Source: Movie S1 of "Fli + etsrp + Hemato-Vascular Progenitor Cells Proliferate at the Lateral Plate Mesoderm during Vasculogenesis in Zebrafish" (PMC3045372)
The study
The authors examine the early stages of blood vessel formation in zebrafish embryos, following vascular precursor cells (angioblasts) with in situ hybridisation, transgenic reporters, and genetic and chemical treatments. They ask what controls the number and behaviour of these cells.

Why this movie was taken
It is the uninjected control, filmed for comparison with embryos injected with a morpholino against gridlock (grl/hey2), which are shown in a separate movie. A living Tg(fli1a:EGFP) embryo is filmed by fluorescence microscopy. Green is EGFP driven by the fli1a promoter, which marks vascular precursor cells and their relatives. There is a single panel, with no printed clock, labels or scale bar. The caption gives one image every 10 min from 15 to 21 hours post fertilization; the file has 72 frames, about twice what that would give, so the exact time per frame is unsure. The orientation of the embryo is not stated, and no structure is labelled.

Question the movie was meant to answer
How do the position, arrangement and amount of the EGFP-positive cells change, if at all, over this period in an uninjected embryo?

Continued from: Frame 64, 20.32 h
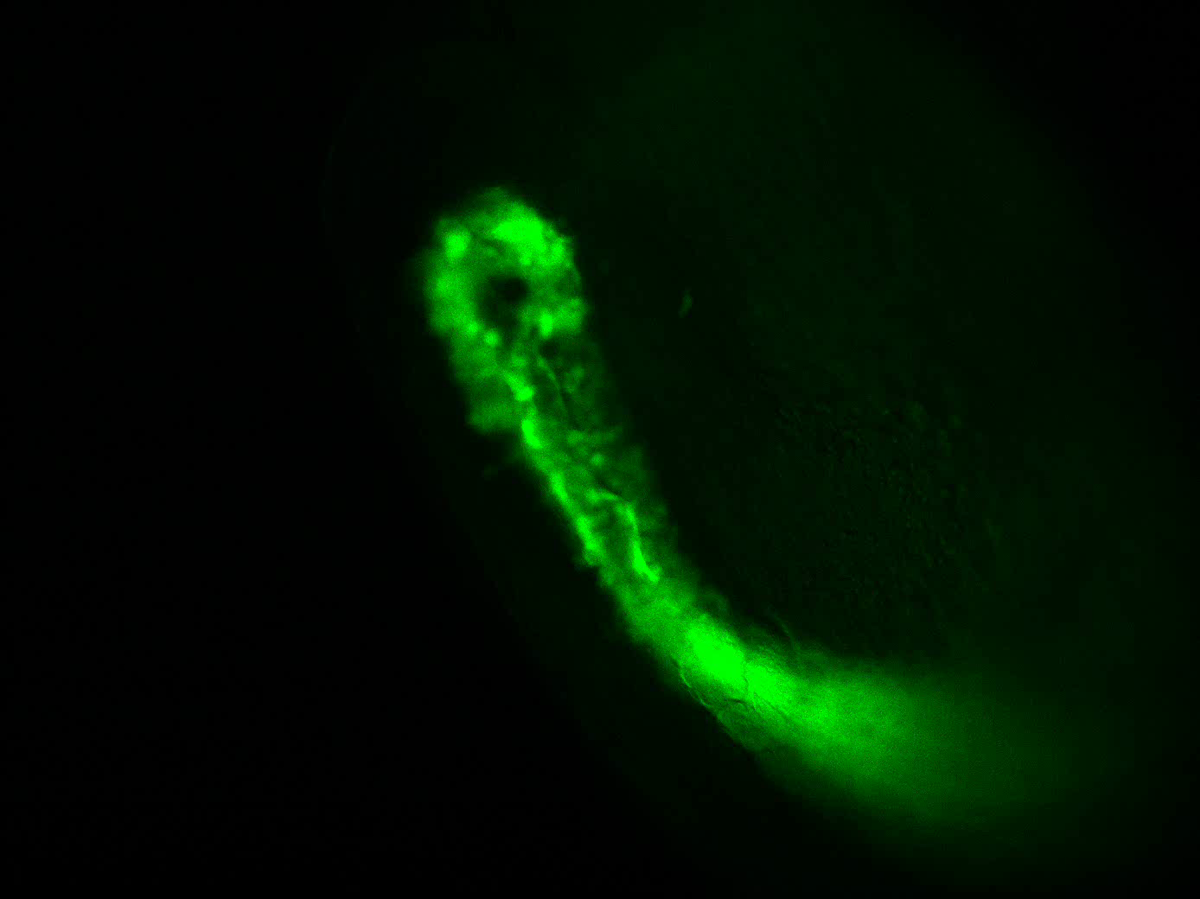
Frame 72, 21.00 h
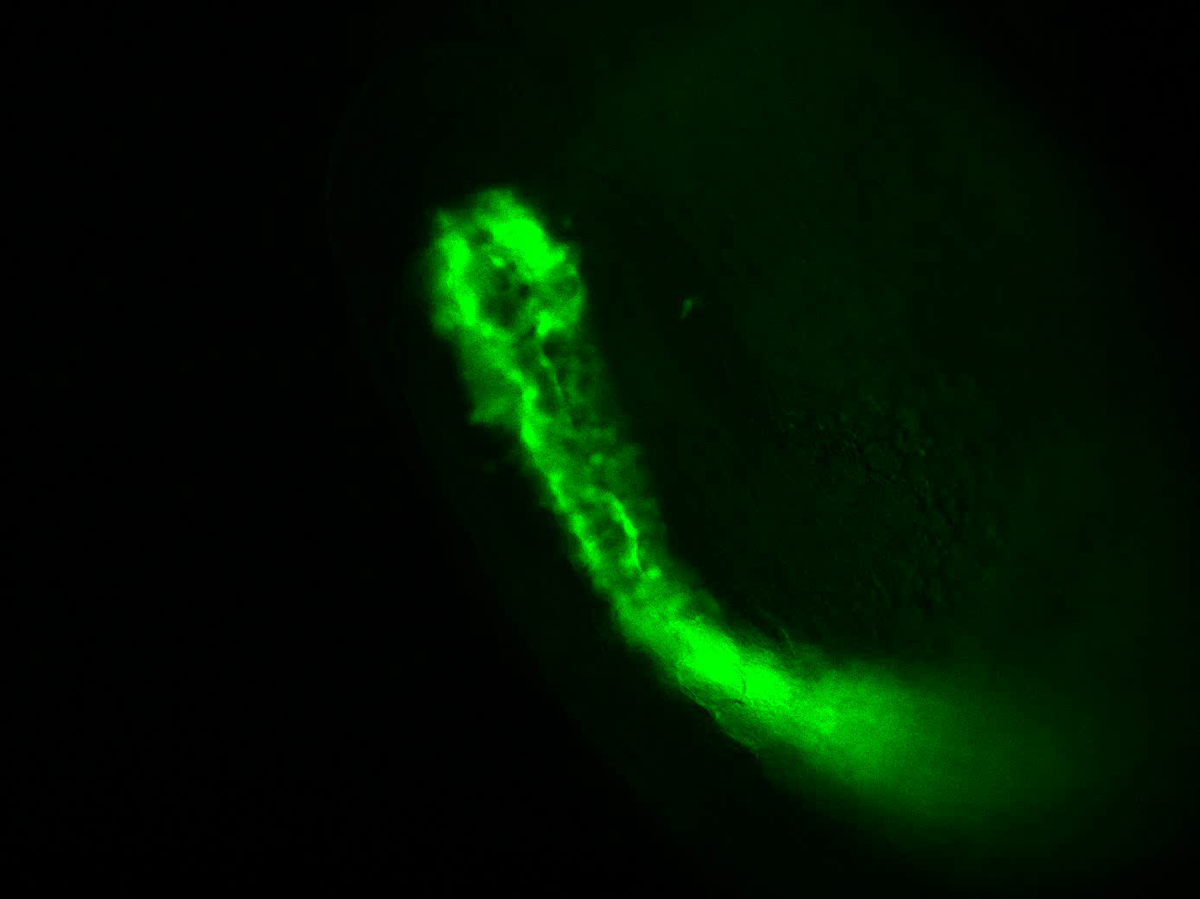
Angioblasts are now refining the connected network, with cords joining into closed loops. Nearer the broad domain, the facing strand bows away from the opposite cord and, from about 20.58 h, the two outline a clearer elongated loop around a dim centre. The opposite row of cells is now an almost unbroken cord. Probably the cells are tightening shared junctions and elongating, but the enclosed space is as likely to be tissue between vessels as a lumen.

At the free ends, the EGFP-negative centre goes on closing: from about 20.66 h what remains is only a dim patch crossed by fine strands, while its margin sharpens into a brighter rim. Cells or processes probably now cross the former hole, completing the convergence there, although EGFP from cells above or below could also fill it. The slender strand persists beside a small round gap.

Over the whole movie, separate bands became a linked, partly cord-like network. Rearrangement is clear. EGFP also rose throughout, but brightness cannot separate more angioblasts from more reporter in each cell or from crowding.

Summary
Angioblasts are mesoderm-derived vascular precursors that migrate, contact one another and assemble into vessels. In zebrafish, they start as bilateral populations and converge toward the midline; here the fli1a reporter follows them and some relatives. At 15.00 h they form two bands meeting at a broad domain, with strands and net-like cells at their inner edges. By 16.52 h, branched processes partly span the gap. Some links then withdraw, while cells fill the territory nearer the broad domain by about 17.3 h. By 18.04 h the two sides have largely converged there, and the free ends nearly touch; their bridge broadens by 18.80 h. From about 19.1 h, mesh cells align into longitudinal strands, which form clearer cords and an elongated loop by 21.00 h, when the oval at the free ends has almost filled. Migration, elongation and strengthening adhesion probably drive this, although convergence of the whole tissue could help narrow the field. Closure running from the broad domain toward the free ends fits the head-to-tail wave of trunk angioblasts (PMC8863375), so a trunk view with the free ends toward the tail is likely but unproven. Times are nominal.

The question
The movie answers this partly. Position and arrangement clearly change: separate bands at 15.00 h become connected by a mesh at 16.52 h, largely converge along their middle by 18.04 h, and become a narrow, partly cord-like network by 19.56–21.00 h. The free ends converge last: they become joined by a cellular bridge, and just behind them the outer width of the pattern falls by about 40% over the movie. The amount of EGFP signal rises throughout and more than doubles even in the broad domain, but reporter accumulation, cell crowding and focus can all raise it. Individual cells cannot be counted, so angioblast number remains unresolved. This is one control embryo, and it cannot show by itself what gridlock does.

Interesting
1. Some early links disappear between 16.52 and 17.28 h, whereas the later free-end bridge persists. Angioblasts may test contacts before stabilising a few. I am moderately sure the contacts differ in persistence, but not why. Confocal imaging of membrane and VE-cadherin reporters, with cadherin loss, would test this.

2. The gap closes progressively away from the broad domain, but the free ends also meet directly before the oval behind them fills. Closure may therefore combine a travelling wave with a separate joining at one end, perhaps around a midline tissue near the tail. The order is fairly secure, the anatomy and mechanism are guesses. Photoconverting cells in each region, alongside a general nuclear marker and somite landmarks, would separate migration from tissue convergence.

3. An isolated elongated spot, faint at 19.56 h, is brighter by 21.00 h without travelling far. It could be a separate fli1a-positive cell, such as a blood-lineage relative, or autofluorescence. Confidence is low. Non-transgenic siblings and a myeloid or endothelial co-reporter would distinguish these.

